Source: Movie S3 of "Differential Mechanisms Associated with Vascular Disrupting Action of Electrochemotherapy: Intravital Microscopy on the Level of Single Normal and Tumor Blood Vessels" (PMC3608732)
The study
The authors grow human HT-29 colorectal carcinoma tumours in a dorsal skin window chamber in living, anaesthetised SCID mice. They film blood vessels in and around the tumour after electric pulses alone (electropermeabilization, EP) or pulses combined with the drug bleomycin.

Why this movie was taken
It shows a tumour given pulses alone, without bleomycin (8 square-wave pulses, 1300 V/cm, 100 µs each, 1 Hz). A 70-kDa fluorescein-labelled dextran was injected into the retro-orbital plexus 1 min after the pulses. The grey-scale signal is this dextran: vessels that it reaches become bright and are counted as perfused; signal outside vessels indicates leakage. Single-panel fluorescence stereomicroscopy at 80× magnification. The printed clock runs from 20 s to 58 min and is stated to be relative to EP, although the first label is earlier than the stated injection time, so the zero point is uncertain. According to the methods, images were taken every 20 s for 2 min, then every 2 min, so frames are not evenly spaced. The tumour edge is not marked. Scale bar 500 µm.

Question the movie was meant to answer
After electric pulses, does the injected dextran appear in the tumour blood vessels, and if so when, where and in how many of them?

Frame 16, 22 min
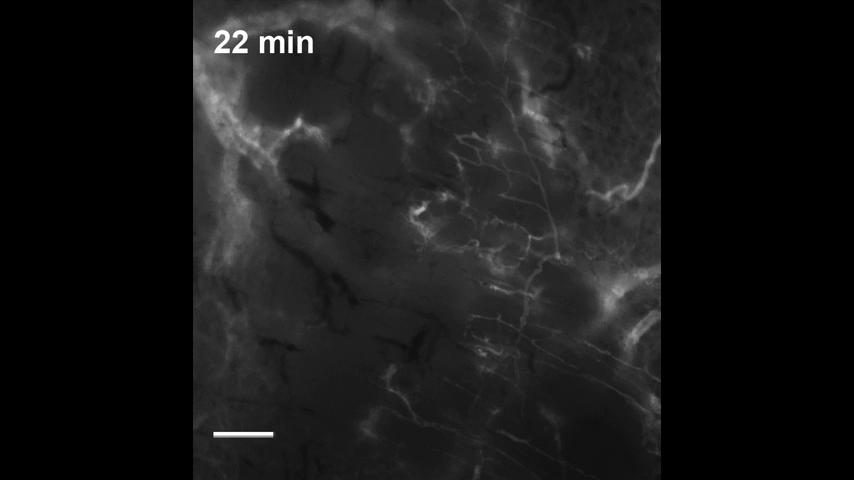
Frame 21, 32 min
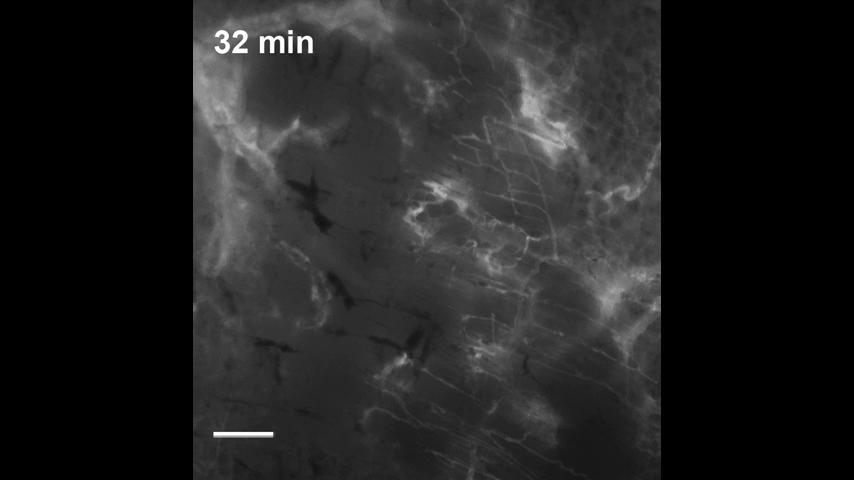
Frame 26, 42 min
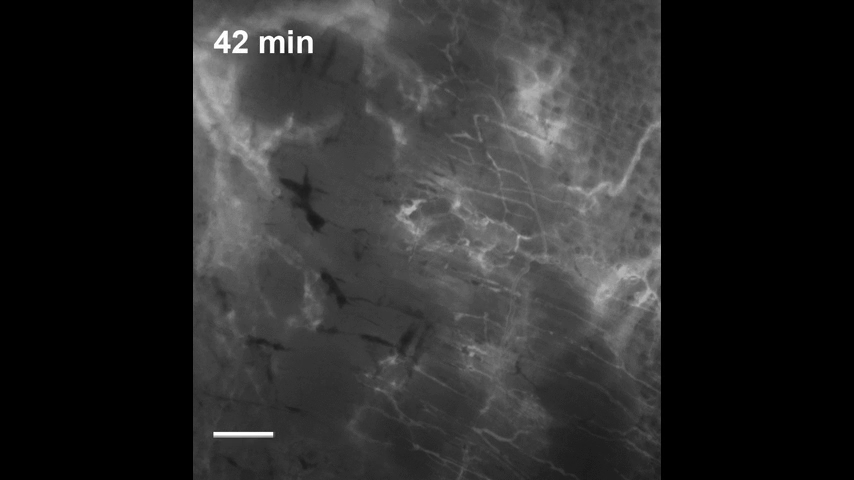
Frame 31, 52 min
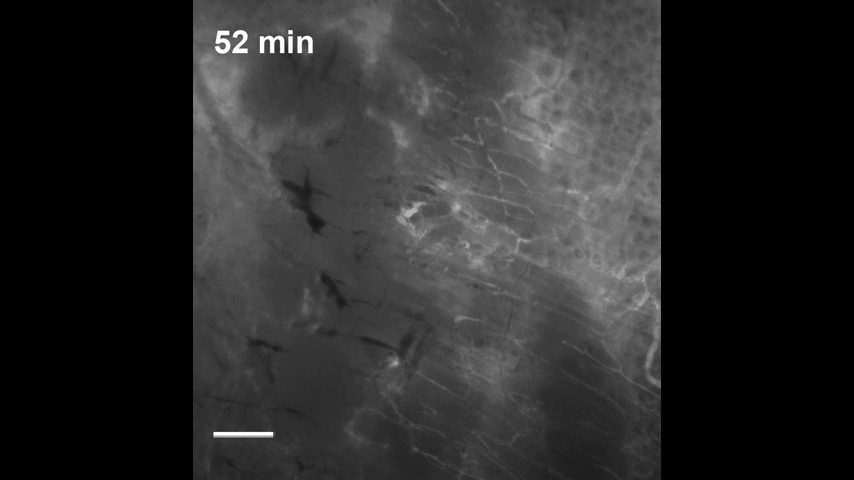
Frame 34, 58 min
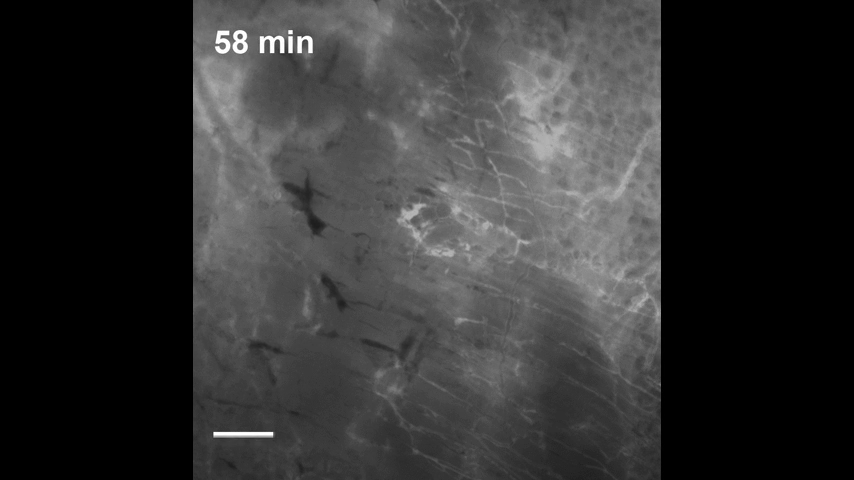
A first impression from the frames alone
Two neighbouring vessels fill in opposite phase, suggesting flow is switched between paths. Frames: the winding vessel is bright at 48 min, fades by 52 min, refills in segments at 54-56 min and is nearly continuous at 58 min. The curved marginal vessel is barely visible at 50 min, bright at 52-54 min, then dims at 56-58 min as the winding one returns. Nearby fat cells and capillaries keep their outlines, which argues against simple defocus. Established: minute-scale flow fluctuations occur in unpulsed mouse tumours too. Inference: a shared feed or drain may be diverted between parallel paths as one resistance changes, by arteriolar tone or a moving red-cell plug. Only one alternation is visible, so coincidence is possible.

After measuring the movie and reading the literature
Two tumour-edge vessels fill oppositely, once, after pulses
In one mouse tumour, about 50 minutes after electric pulses, one edge vessel loses its dye as a neighbour fills, and within six minutes they swap back; this happens once, in one vessel pair, and could be coincidence, so diversion of flow from one to the other is not shown.

Tests that diversion needs (flow direction, a traced junction, a focal series, a second event) cannot be run on this movie. What can be said covers one swap in one vessel pair in one animal.

After the pulses this tumour's vessels stay dark for minutes and then refill patchily. Near the end, a winding vessel in the marginal fat and a curved vessel below it trade brightness. The pixels support this: the winding vessel's integrated signal goes 206, 76, 198 at 48, 52 and 58 min, the curved one's 70, 287, 70. Their traces correlate at -0.88 over frames 25-34, and among 12 variable segments only the curved vessel opposes the winding one.

Imaging faults are unlikely to be the main cause. Drift is within 0.6 px, nothing local is clipped, and fat texture near the winding vessel barely changes at 50-52 min. But some checks go the other way: the texture beside the curved vessel loses its match with 48 min (0.70 at 52, 0.11 at 58 min), the left of the field dims at 52 min, and the whole frame brightens at 54 min.

The statistics are weak. Independent random walks match this correlation in 2.3% of draws; with 66 segment pairs, about one or two such pairs would be expected by chance. The winding vessel also begins to fall one frame before the curved one rises, and at 18 min both seem filled, by eye.

The paper's Fig. 4 shows what the movie crops: a larger vessel just outside the right edge, joined by a neighbouring branch. A common parent is plausible, but neither vessel's junction with it is resolved, so this is inference. Dextran marks plasma filling, not flow.

The paper reports lock, partial restoration and transient rim re-perfusion, with mean vessel density rising, falling and rising again; no vessel pair is described in what I read. Unstable flow at the edge of window-chamber tumours is long known, and redundant networks can oscillate in models. The control and drug-treated movies showed no such pair, but with only 10 and 1 testable pairs. The control also has some changing vessels, so a link to the pulses is not shown.

I conclude that opposite-phase filling happened once and is most likely patchy unstable re-perfusion of a known kind. Diversion between branches stays open at about 22%, and the specific shared-parent version at about 15%. The uncropped field with faster red-cell tracking would decide.

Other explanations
1. Flow diverted between branches of a shared parent (about 22%). For: opposite swap and return; Fig. 4 EP+1 min shows a large vessel just beyond the movie's right edge, joined by the neighbouring Y-shaped branch, and W heads toward it. Against: junctions of W and C with it are not resolved; W falls one frame before C rises; one event; chance count above.
2. Red-cell plugs or haematocrit shifts changing dye content (about 12%). For: W returns in segments. Untested: red cells are not imaged.
3. Focus or other imaging artefact as the main cause (about 6%). For: texture beside C changes and the left field and overall brightness shift. Against: C's sharp-edged five-fold gain in integrated signal and unchanged fat texture near W at 50-52 min, small drift, no clipping.
Leaked dye lowering contrast explains a slow decline of W, but not its return at 58 min.

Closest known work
Nearest: PMC7793090 (opened in part; review by Bader, Dewhirst, Hammond): unstable flow and transient stasis at the edge of window-chamber tumours, red-cell flux fluctuating 2-3 cycles/h in single microvessels, total stasis under 5%, neighbours usually coordinated. Same: minutes-scale unstable filling at the tumour edge. Differs: mostly unpulsed tumours, and no opposite-phase pair in the passages read.
PMC3608732 (opened): same movie, transient re-perfusion; population averages only.
PMC9270315 (opened in part): three-node model in which a redundant vessel gives self-sustained oscillation; theory only.
PMC3464392 (opened in part): same field, pulses on normal skin vessels, short lock and vasoconstriction; no alternation in passages seen.
PMC2361464 (not opened, search listing only): vascular effect of pulses and electrochemotherapy in sarcoma, by laser Doppler and power Doppler.
Left as new: one opposite-phase pair in one pulsed tumour.

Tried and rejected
Drift and saturation as the cause. Pure defocus as the main cause, although texture beside C did change. An apparent earlier swap at 16-18 min: dropped, because the tissue drifts 5-6 px per frame toward the right margin in that region and C seems still partly bright at the edge. Fixed-ROI traces before frame 24, unreliable from non-rigid drift and edge loss. Significance from correlation alone: rejected after counting pairs. The same scan finds 1 of 36 pairs in S3 with a different segment set; its identity was not printed.

